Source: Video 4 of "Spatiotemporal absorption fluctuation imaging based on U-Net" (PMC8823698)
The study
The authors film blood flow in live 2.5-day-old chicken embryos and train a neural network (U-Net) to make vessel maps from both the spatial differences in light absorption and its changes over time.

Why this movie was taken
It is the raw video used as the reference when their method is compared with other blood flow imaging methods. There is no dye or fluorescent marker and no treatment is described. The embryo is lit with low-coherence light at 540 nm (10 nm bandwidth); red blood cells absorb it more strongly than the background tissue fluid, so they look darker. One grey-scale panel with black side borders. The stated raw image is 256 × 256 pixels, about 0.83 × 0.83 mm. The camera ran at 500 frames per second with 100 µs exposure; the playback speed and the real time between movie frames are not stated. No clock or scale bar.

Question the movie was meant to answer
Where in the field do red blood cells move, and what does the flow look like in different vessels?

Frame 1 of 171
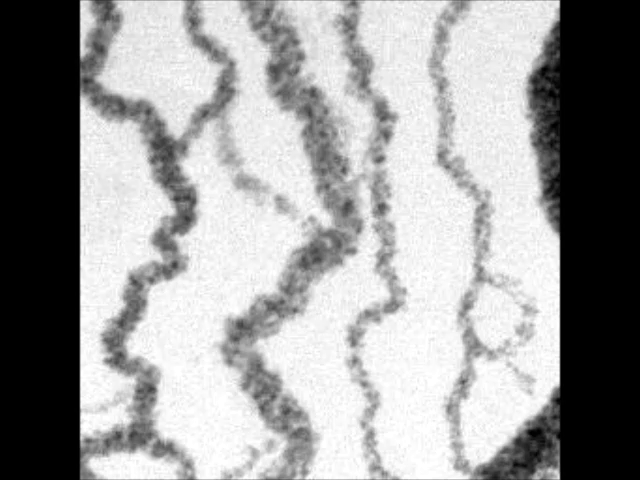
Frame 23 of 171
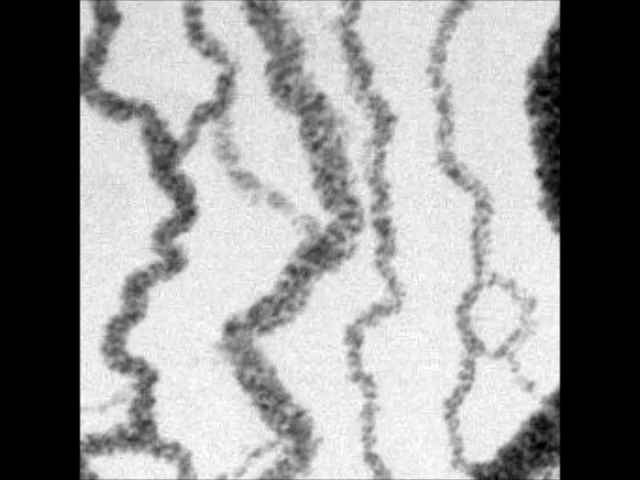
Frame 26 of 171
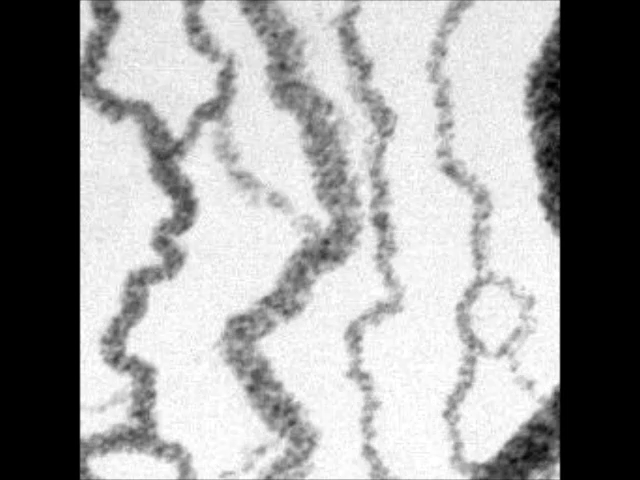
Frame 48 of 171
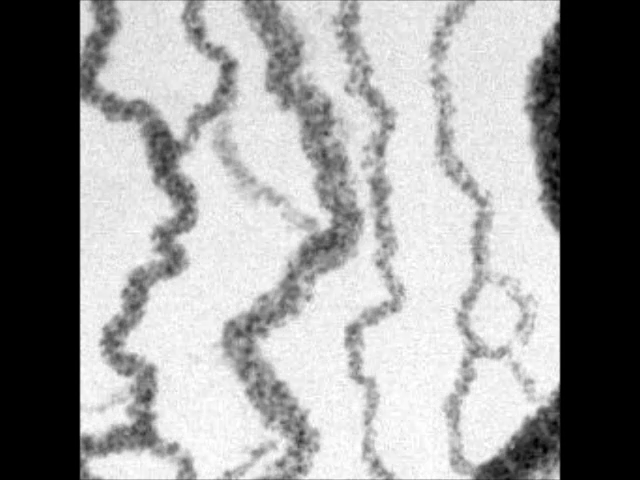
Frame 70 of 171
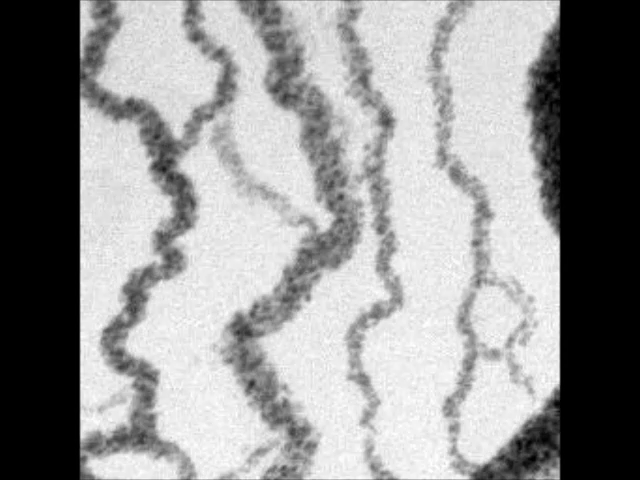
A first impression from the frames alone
Open fine branch creeps about 30 times slower than the vessel it opens from. Cells reach the central vessel's edge, yet the notes' tracking gives about 0.6 µm per frame in the branch against about 17 µm per frame in the central vessel. The creep is always away from the central vessel and never reverses. Inference: the two ends sit at nearly equal pressure, or resistance in the branch is very high. In other vascular beds, low-flow links are candidates for pruning, but no regression is seen here.

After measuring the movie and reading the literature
A slow side branch that pulses each heartbeat
In one side branch of one chick embryo, blood cells crept about 28 times slower than in the large vessel beside it, in one net direction, slowing in every heartbeat and reaching top speed slightly earlier in the beat than cells in the nine other vessels measured.

The first reader saw blood cells creep through a side branch about thirty times more slowly than in the large central vessel it opens from, and suspected equal pressures or high resistance. The cause cannot be tested here: there is no pressure reading, plasma tracer, depth or later imaging. What follows concerns one branch in one embryo.

The slow creep is real. Speed is 0.55-0.60 µm per frame at four time lags, and 9 of 9 long tracks move away from the central vessel, at 0.28-0.88. The central vessel runs at 16.3-16.7: a ratio of 27-28. Drift is below half a pixel, and playing the movie backwards flips the sign.

'Never reverses' is too strong. Smoothed speed is never negative (0 of 161 frames), but raw single-frame estimates are negative in 9 of 170, and 3 of 9 tracks step back by 1-2 pixels. No sustained reversal is the safe claim.

The creep also pulses, from about 0.2 to 1.0 µm per frame at the common 19.7-frame beat. In 8 of 8 beats it peaks before nine other measured vessel stretches, by 0.09-0.27 beat; correcting for tissue motion leaves this unchanged.

As to cause, narrow bore along the branch is a poor explanation: its cell column is as wide as vessels 5-9 times faster. A small pressure difference between two parallel vessels fits, and fits the odd pulse timing, but remains inference. A narrowed mouth is the main rival: cells sometimes pass there as a thin column, although the median width is near that of the branch. The exit at the far end could be an overlap.

Against a general rule: 2 of 3 other movies show slow one-way vessels, none with so large a ratio, and the slow vessel in SD003 peaks later, not earlier, than its six neighbours. Capillaries in the main field also lead, the tail almost as much. Comparison with the fastest vessel in view inflates the headline ratio.

The source paper draws the branch in Fig. 7 without label or speed. In chick networks of this age, vessels of like diameter are known to differ about tenfold in speed, and new connectors are slow. In zebrafish brain slow loop segments tend to be pruned; fate is untested here.

Verdict: a real case of ordinary flow heterogeneity. The only part left as possibly new is the early pulse in this single branch.

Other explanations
1. Resistance at a narrowed mouth (about 20% as main cause, likely some contribution). For: thin hooked column in frames 58-66 and 148-160. Against: median column width at the mouth 22.5 µm and 90th percentile 27.7, near branch calibre; wide cell group in frames 38-50. The measured width follows cells, so a plasma-filled lumen looks narrow; and the second mouth position (17-42 µm) is contaminated by the central vessel.
2. Cell-plasma slip, plasma faster than cells (about 8%). For: low absorbance, OD 0.10 against 0.24-0.27 in the central vessel. Against: many-fold slip is unlikely in a 24-28 µm lumen (inference). Untested without tracer.
3. Regressing, partly blocked or newly opened segment (about 5%). No test possible in 8.5 beats.
4. Mismatch, aliasing, drift or tissue motion (about 2% for the net creep). Against: multi-lag agreement, single tracks, drift below 0.5 px, sign flips on time reversal.

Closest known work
Nearest: PMC4019654 (opened). Micro-PIV in seven 2-3 day chick vitelline networks: 1 µm/s to 1 mm/s in 25-500 µm vessels; three segments of 106-131 µm differ almost tenfold in speed; new small segments join existing ones with lower speed. It recorded phase-locked fields but reports time-averages in the passages read. Same: tissue type and stage, wide speed range at like calibre, slow small connectors. Left as new: only the beat-phase lead in one cross-link, n = 1.
PMC3419171 (opened): zebrafish midbrain; later-pruned segments 0.24 against 0.46 mm/s, more variable and more often bidirectional. Same: slow loop-forming segments. Different: days of follow-up; here no fate data and no sustained reversal.
PMC10385109 (opened in part): red cell partition in ladder microchannels, in vitro.
Listing only, not opened: PMC8220266, PMC13561423, PMC3795766.
Two searches aimed at the pulse-phase or chick pruning question returned nothing relevant; that is weak evidence of absence.

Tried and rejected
Aliasing of the fast vessel: upper stretch agrees at lags 1-2, lower stretch uninformative. Drift: too small. Tissue motion as source of the pulse: an earlier estimate allowed up to a third; the direct per-frame correction removes at most about 17% of amplitude and does not shift the phase. 'Static spots' patch dropped, contaminated by moving cells. Lower-left vessel dropped as a clean static control. Guessed beat periods for other movies replaced by fitted ones (about 28 frames in SD002 and SD003, 42-43 in SD001). Absolute speed not claimed: frame interval unknown; if a beat lasts 0.4-0.5 s (assumption) the branch runs at about 24-30 µm/s, within the quoted chick range.

